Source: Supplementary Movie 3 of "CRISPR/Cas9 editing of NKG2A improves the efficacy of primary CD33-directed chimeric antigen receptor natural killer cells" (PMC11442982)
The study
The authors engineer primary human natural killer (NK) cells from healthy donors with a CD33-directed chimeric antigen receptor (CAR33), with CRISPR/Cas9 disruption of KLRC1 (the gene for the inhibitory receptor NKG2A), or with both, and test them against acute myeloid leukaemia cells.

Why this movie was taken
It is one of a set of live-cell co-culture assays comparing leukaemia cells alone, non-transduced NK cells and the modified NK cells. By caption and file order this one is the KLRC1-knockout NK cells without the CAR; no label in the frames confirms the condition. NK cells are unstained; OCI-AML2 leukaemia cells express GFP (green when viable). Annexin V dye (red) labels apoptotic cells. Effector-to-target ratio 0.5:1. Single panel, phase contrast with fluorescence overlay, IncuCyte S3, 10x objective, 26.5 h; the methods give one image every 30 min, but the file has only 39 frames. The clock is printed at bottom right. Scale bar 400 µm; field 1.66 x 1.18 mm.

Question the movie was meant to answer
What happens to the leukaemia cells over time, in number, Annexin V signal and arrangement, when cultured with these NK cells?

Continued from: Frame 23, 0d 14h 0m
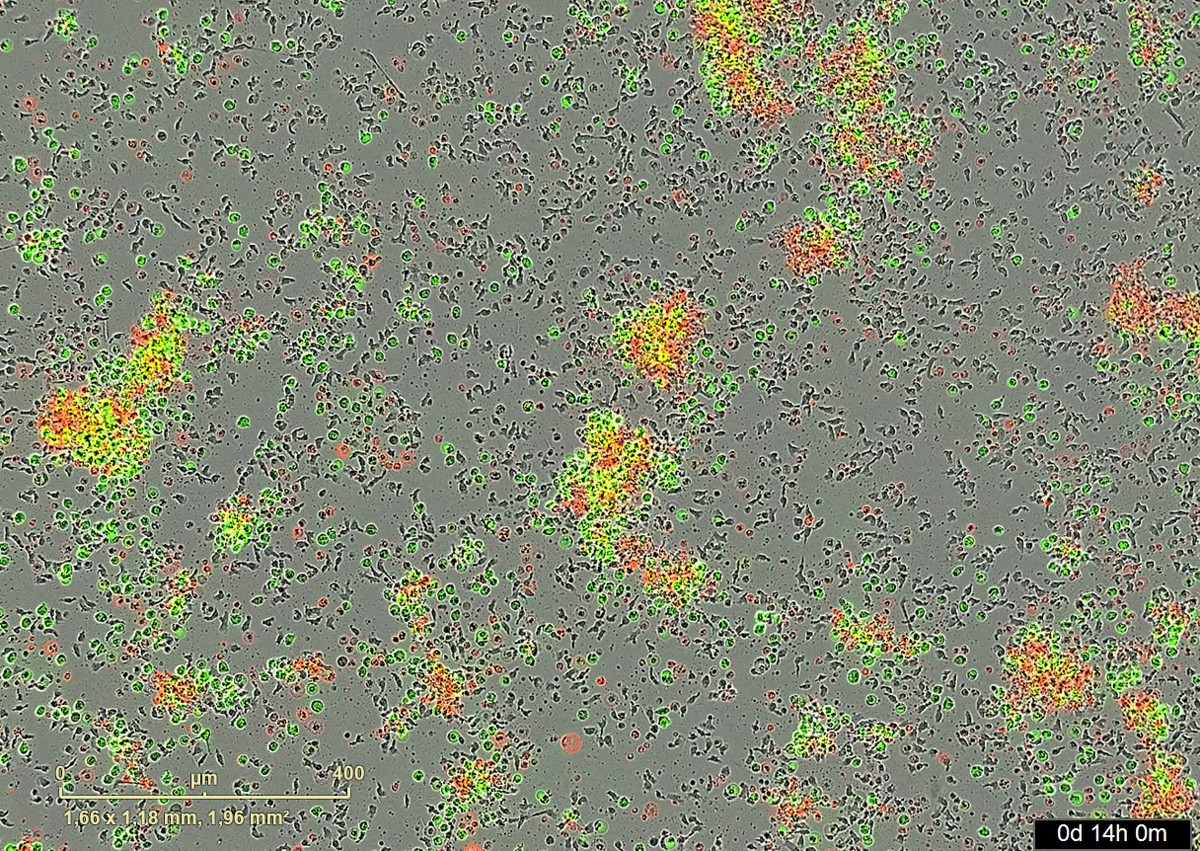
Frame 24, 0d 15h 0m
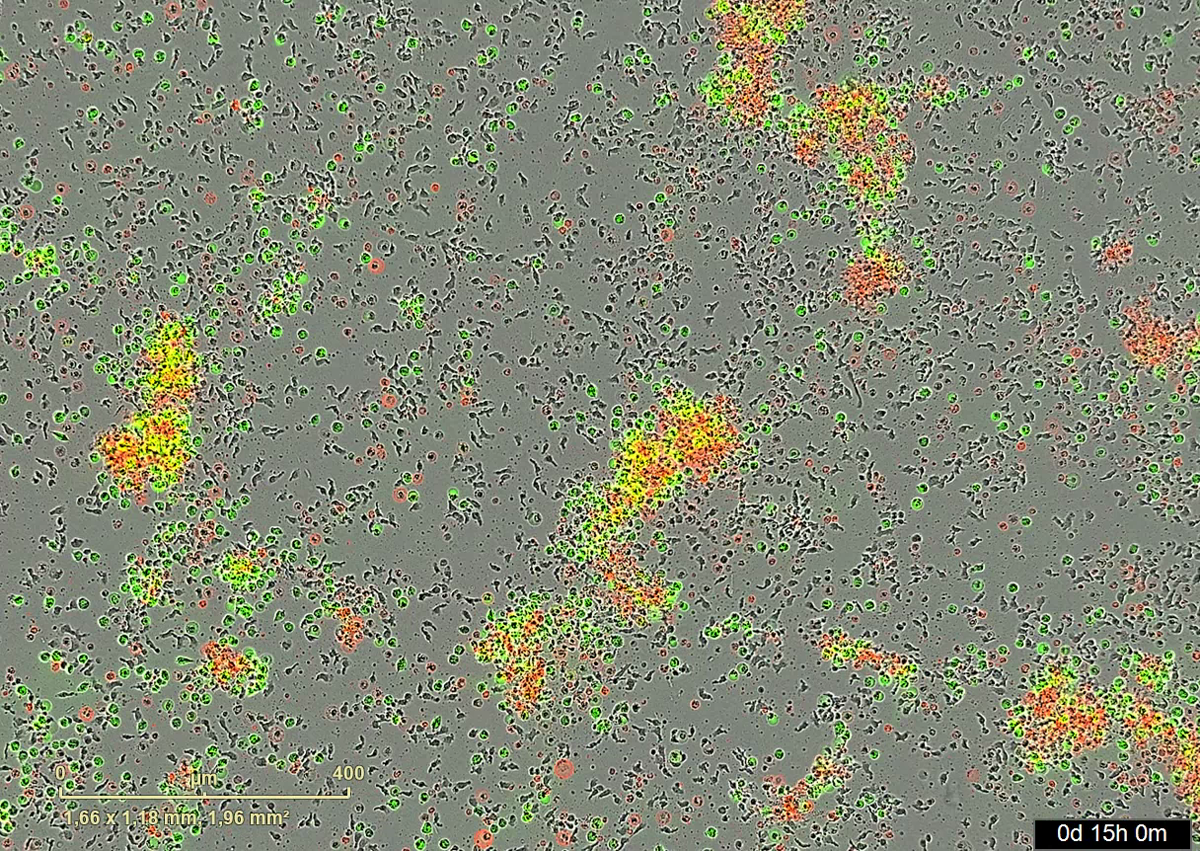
The mixed clusters are linking into longer chains, mostly without mixing their contents. Near the centre, the separate upper aggregate closes a gap of roughly 50 µm and joins the chain, whose Annexin V-rich, GFP-poor tail is still recognisable. Below it, two small aggregates have become one broader body bordered by many GFP-bright leukaemia cells, with loose cells reaching toward that tail. At the upper right, a GFP-rich strand now connects an Annexin V-rich clump to the larger mass. Viable leukaemia cells thus probably form part of these bridges, perhaps held together by NK cells gripping several partners.

Many structures have moved downward by about 40 µm, partly reversing the last upward shift and favouring a stage offset or current for that component; the unequal remainder still fits local pulling.

The leukaemia population shrinks as this goes on. Isolated GFP-bright cells fall by about a tenth in the hour, and GFP-dominant material inside the clusters by about a fifth, while Annexin V stays level. That pattern fits cells passing from viable to apoptotic within the aggregates and then losing GFP, although tighter stacking could mask some GFP. GFP-bright cells persist both free and clustered.

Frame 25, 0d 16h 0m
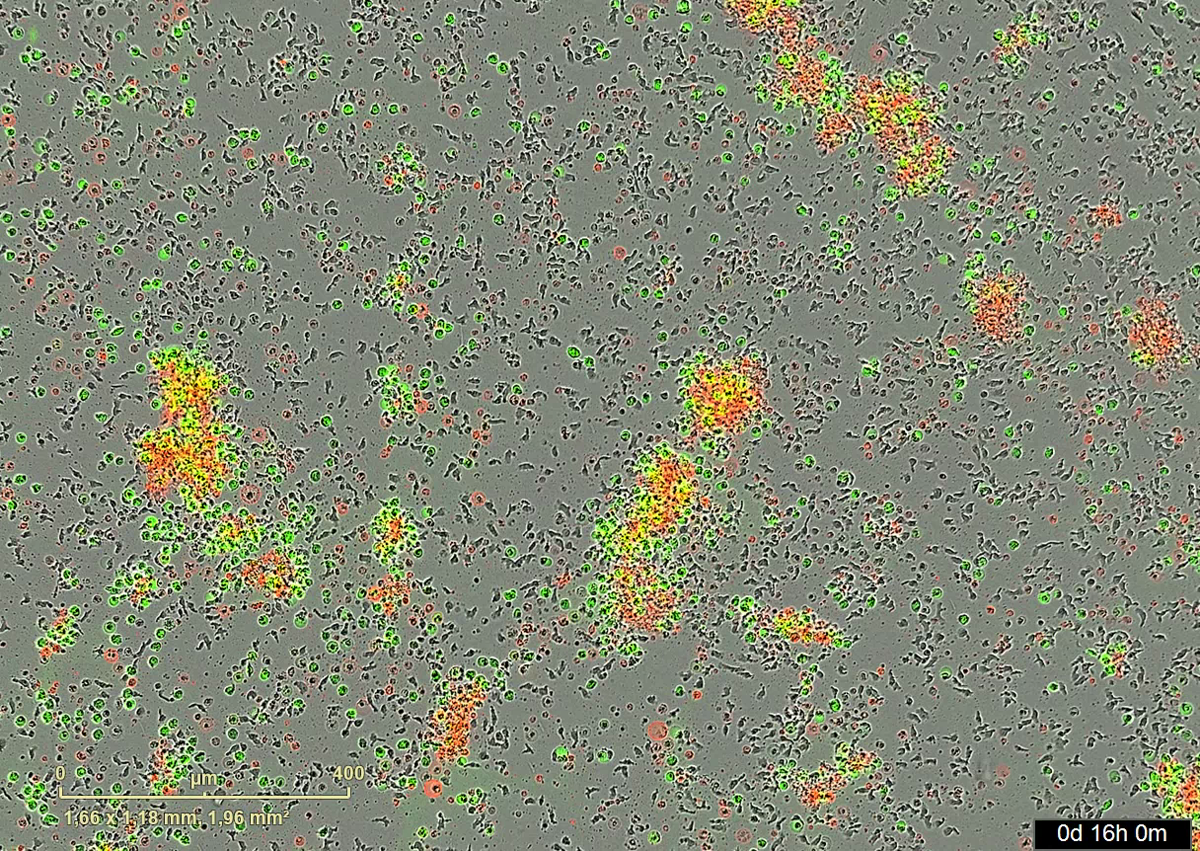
The mixed clusters are breaking apart again at several links, so the bridges I described at 15 h were mostly temporary. Near the centre, the upper aggregate detaches, and the lower body moves about 100 µm from the chain. It is now smaller, Annexin V-rich and GFP-poor, while the chain's lower end is broader and bordered by GFP-bright leukaemia cells. Its viable partners probably passed to the chain as NK cells pulled and released them, although GFP loss on death could contribute. At the upper right, the GFP-rich strand is gone and its Annexin V-rich clump stands alone, roughly 170 µm away.

On the left the opposite happens: two small aggregates reach the large mass and extend it. Separations and joins in the same hour fit local traction, with drift adding to it.

The large lower-right cluster has mostly left the field, so the signal lost there is not killing. Free GFP-bright cells are a separate measure and fall by about a tenth again, so loss of viable leukaemia cells continues; several hundred still remain across the field.

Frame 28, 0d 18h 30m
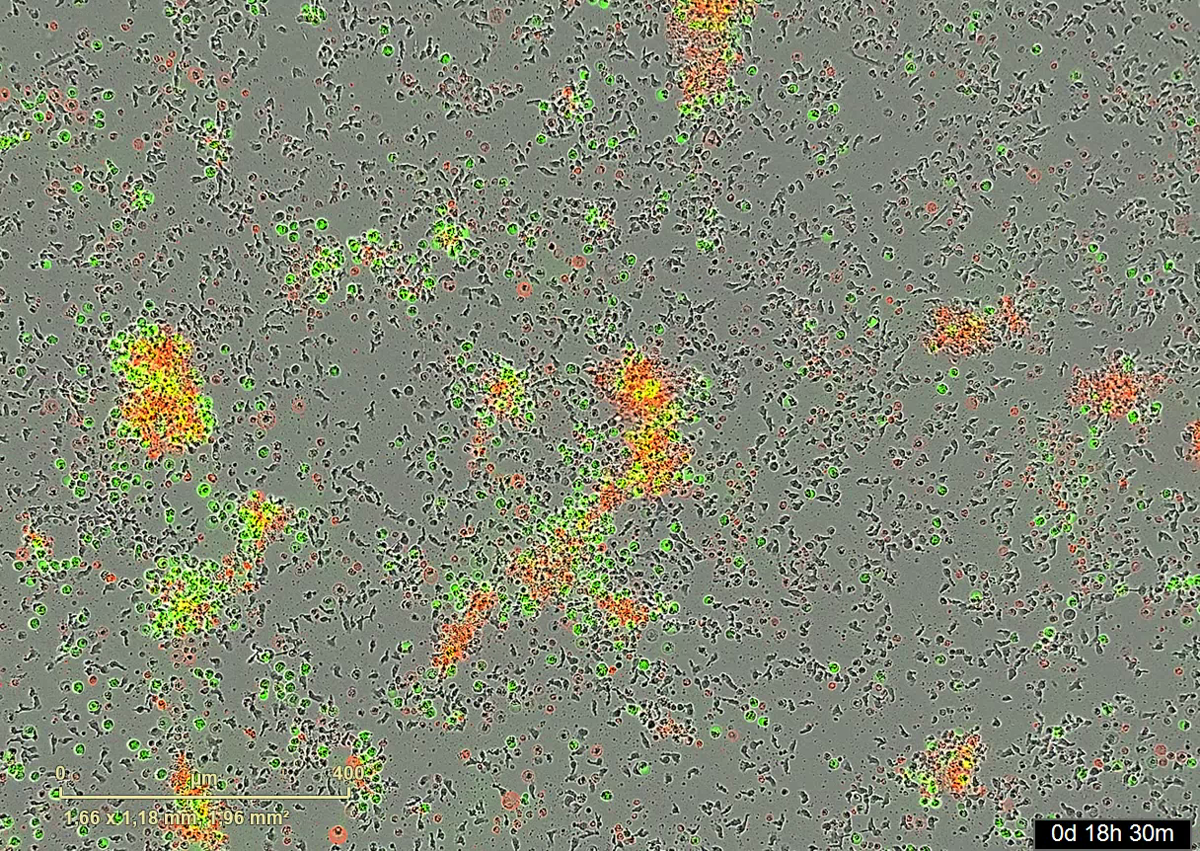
The mixed clusters in the centre are reassembling, so the separations I described at 16 h were themselves temporary. The upper aggregate regains contact with the chain during the next hour, and by 17.5 h they form a diagonal band with the lower, Annexin V-rich body almost at its end, about 500 µm in all. By 18.5 h its upper part has bent and thickened, while its GFP-poor lower end spreads toward a small neighbour. Local NK pulling could do this, with drift contributing.

On the left, the small aggregates I reported as extending the large mass have already left it by 16.5 h. The mass rounds up, and one aggregate now trails a thin strand toward a GFP-rich cluster.

Two clumps on the right stay Annexin V-rich and GFP-poor, probably largely dead cells, though departing viable neighbours could also lower GFP. Across the whole field, isolated GFP-bright leukaemia cells fall by about a fifth in 2.5 h without any growth of the clusters, so continuing death is a better explanation than capture. Annexin V also dips, but the large upper aggregate is partly leaving the field, so that lost signal is not biological.

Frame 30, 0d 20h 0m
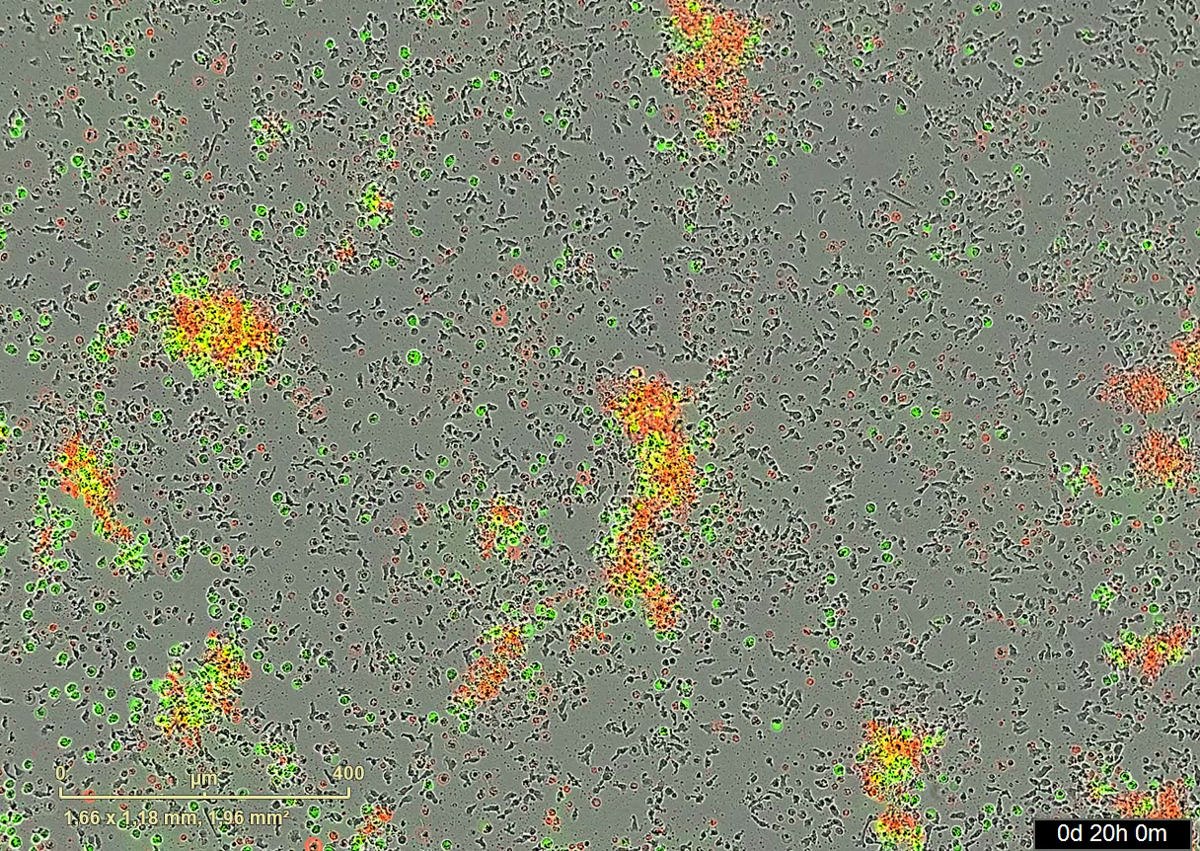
The mixed clusters go on exchanging partners, and the central chain now sheds its lower, Annexin V-rich body. The gap is visible by 19 h and persists at 20 h, while the chain takes in the small neighbour as its tail and straightens. The strand I noted on the left does close: by 19 h it has pulled its aggregate into the GFP-rich cluster. NK cells gripping and releasing shared targets could explain both outcomes. Another lower-left cluster rises about 150 µm in 30 min and by 20 h has passed the GFP-rich one without fusing. That is too fast for traction alone, so currents probably contribute; and because its neighbour moves the other way, a plate shift cannot be the whole cause.

On the right, the two Annexin V-rich clumps draw closer without fusing and stay GFP-poor, supporting accumulated dead cells. Isolated GFP-bright leukaemia cells are nearly a fifth fewer than at 18.5 h over the whole field, and most visibly around the centre and right; many of those left lie on the left. Clusters entering from the top and bottom add Annexin V signal, so that gain cannot be read as new killing.

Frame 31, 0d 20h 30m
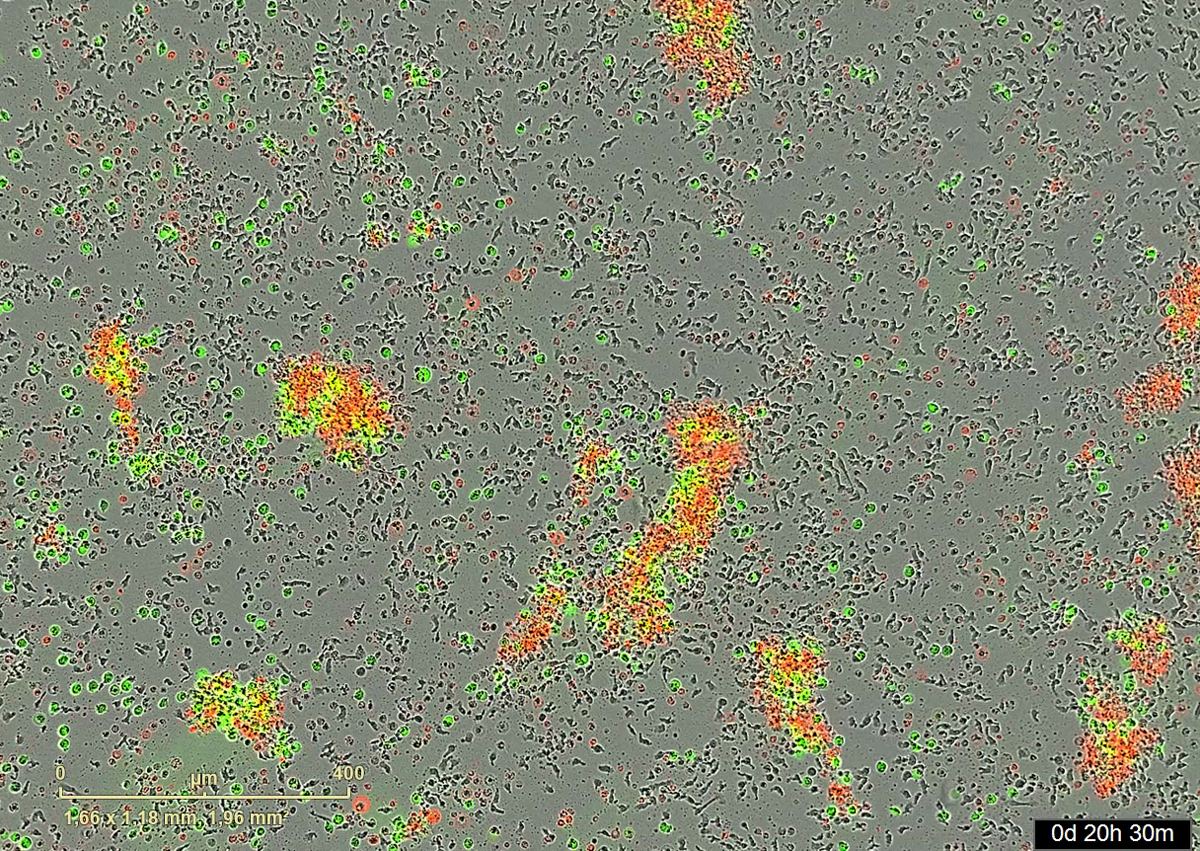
The mixed clusters are sliding over a nearly settled layer of cells, which suggests they are held only weakly to the well floor. On the left, the large mass travels about 190 µm in 30 min while its GFP-rich neighbour moves a similar distance the opposite way along the field, yet free GFP-bright cells nearby appear to shift only some tens of micrometres. A plate shift would move both populations together. At about 6 µm/min, local currents acting on bulky aggregates probably dominate here, with NK traction reshaping them, so I gave that traction too much weight in earlier notes.

Partners keep changing: two lower-right aggregates become one tapering body, the central chain's lower end thickens, and the shed Annexin V-rich body draws closer without clearly rejoining. The GFP-poor right-hand clumps separate again.

Annexin V is mostly redistributed, including by a cluster entering at the lower right, and viable leukaemia cells remain. No burst of killing accompanies this movement.

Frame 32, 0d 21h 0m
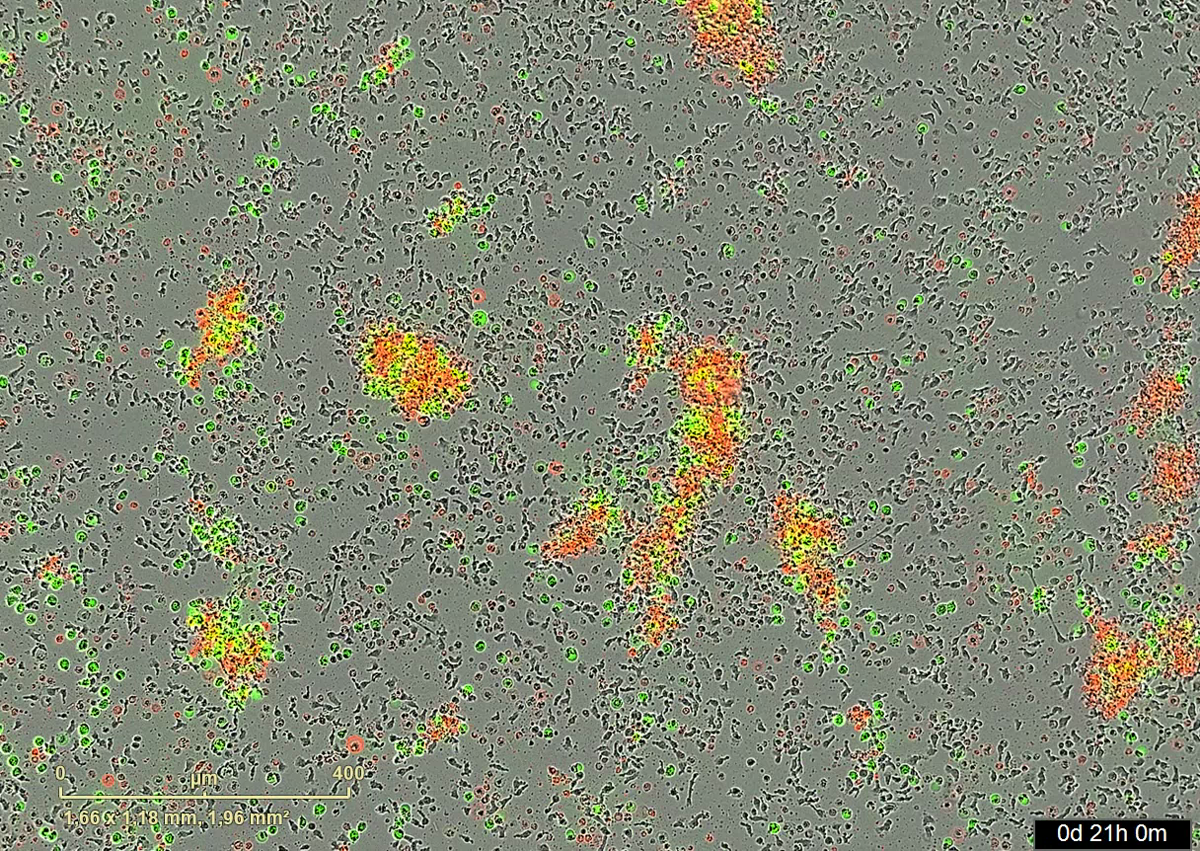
The mixed clusters are carried together while their links keep changing. Most rise by about 80-200 µm, and those on the left also move toward the centre. A large GFP-bright free cell beside the left mass and an isolated Annexin V-positive cell at the lower left appear to shift 80-110 µm too, so I overstated how settled the surrounding layer was; much of this motion is probably shared current or plate displacement. The unequal remainder fits drag on weakly held aggregates, plus NK traction.

The central chain lengthens and narrows while a small aggregate closes on its upper end; the shed Annexin V-rich body stays apart. The tapering lower-right body loses its tip, now about 130 µm behind, so that junction was weak. At the lower left, GFP-bright, mostly Annexin V-negative leukaemia cells lie in a loose group with unstained cells, perhaps an early cluster.

Annexin V shows no clear net rise, so viable leukaemia cells are still persisting amid plentiful NK contacts.

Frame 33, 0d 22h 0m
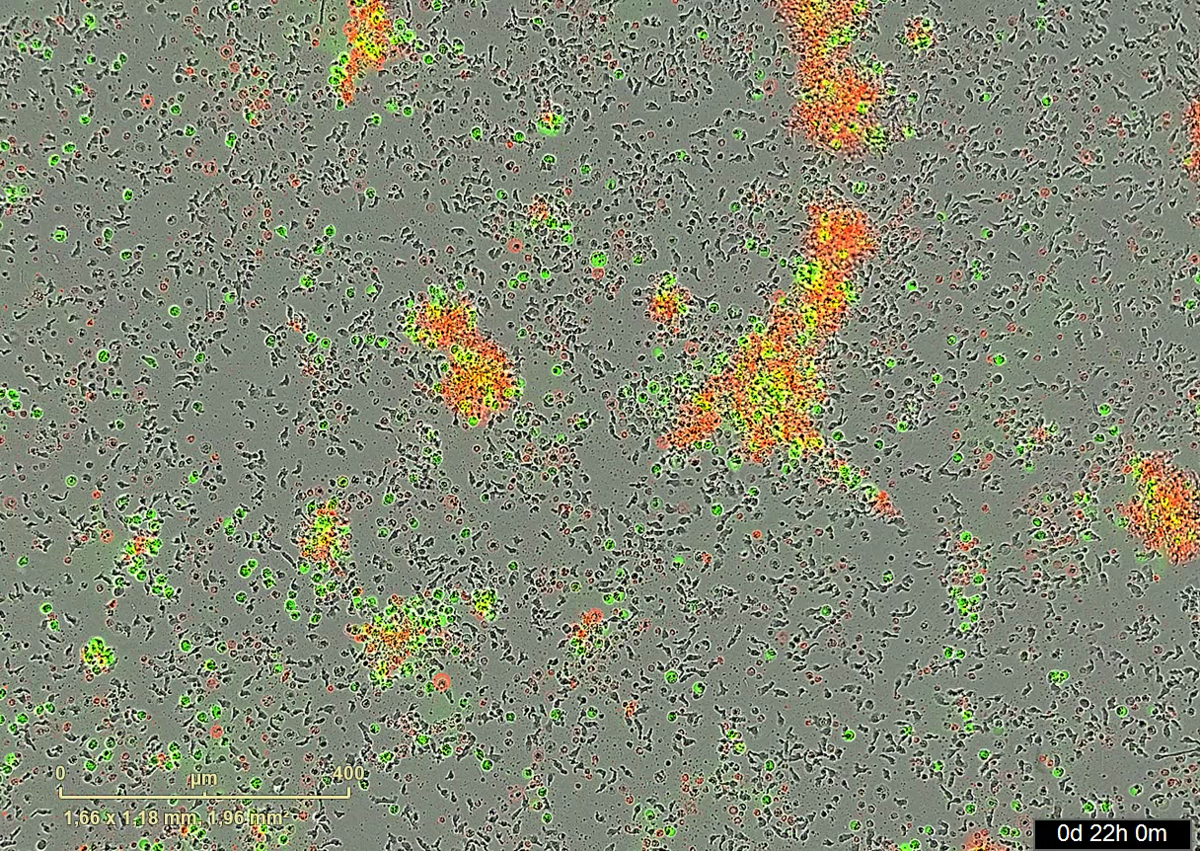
The central mixed clusters have converged, so the Annexin V-rich body shed earlier is back in the chain. It now forms the left arm of a large branched aggregate and remains recognisably GFP-poor. The former right-hand neighbour has probably joined too, giving the broad lower end and the thin strand trailing from it. A small aggregate, probably the one closing on the chain's upper end, is left behind instead.

Much of the travel is shared: free cells, including a large GFP-bright one, appear to move roughly 150-200 µm toward the upper right, against about 240 µm for the chain. Current or plate displacement probably brought the bodies together, with adhesion between NK and leukaemia cells holding them. The left mass is now two-lobed, through stretching or capture of its neighbour.

GFP-bright leukaemia cells sit at the new junction and persist free, so this join is not clearly killing. Several right-hand clumps have probably left the field, which removes Annexin V signal without any biological decline.

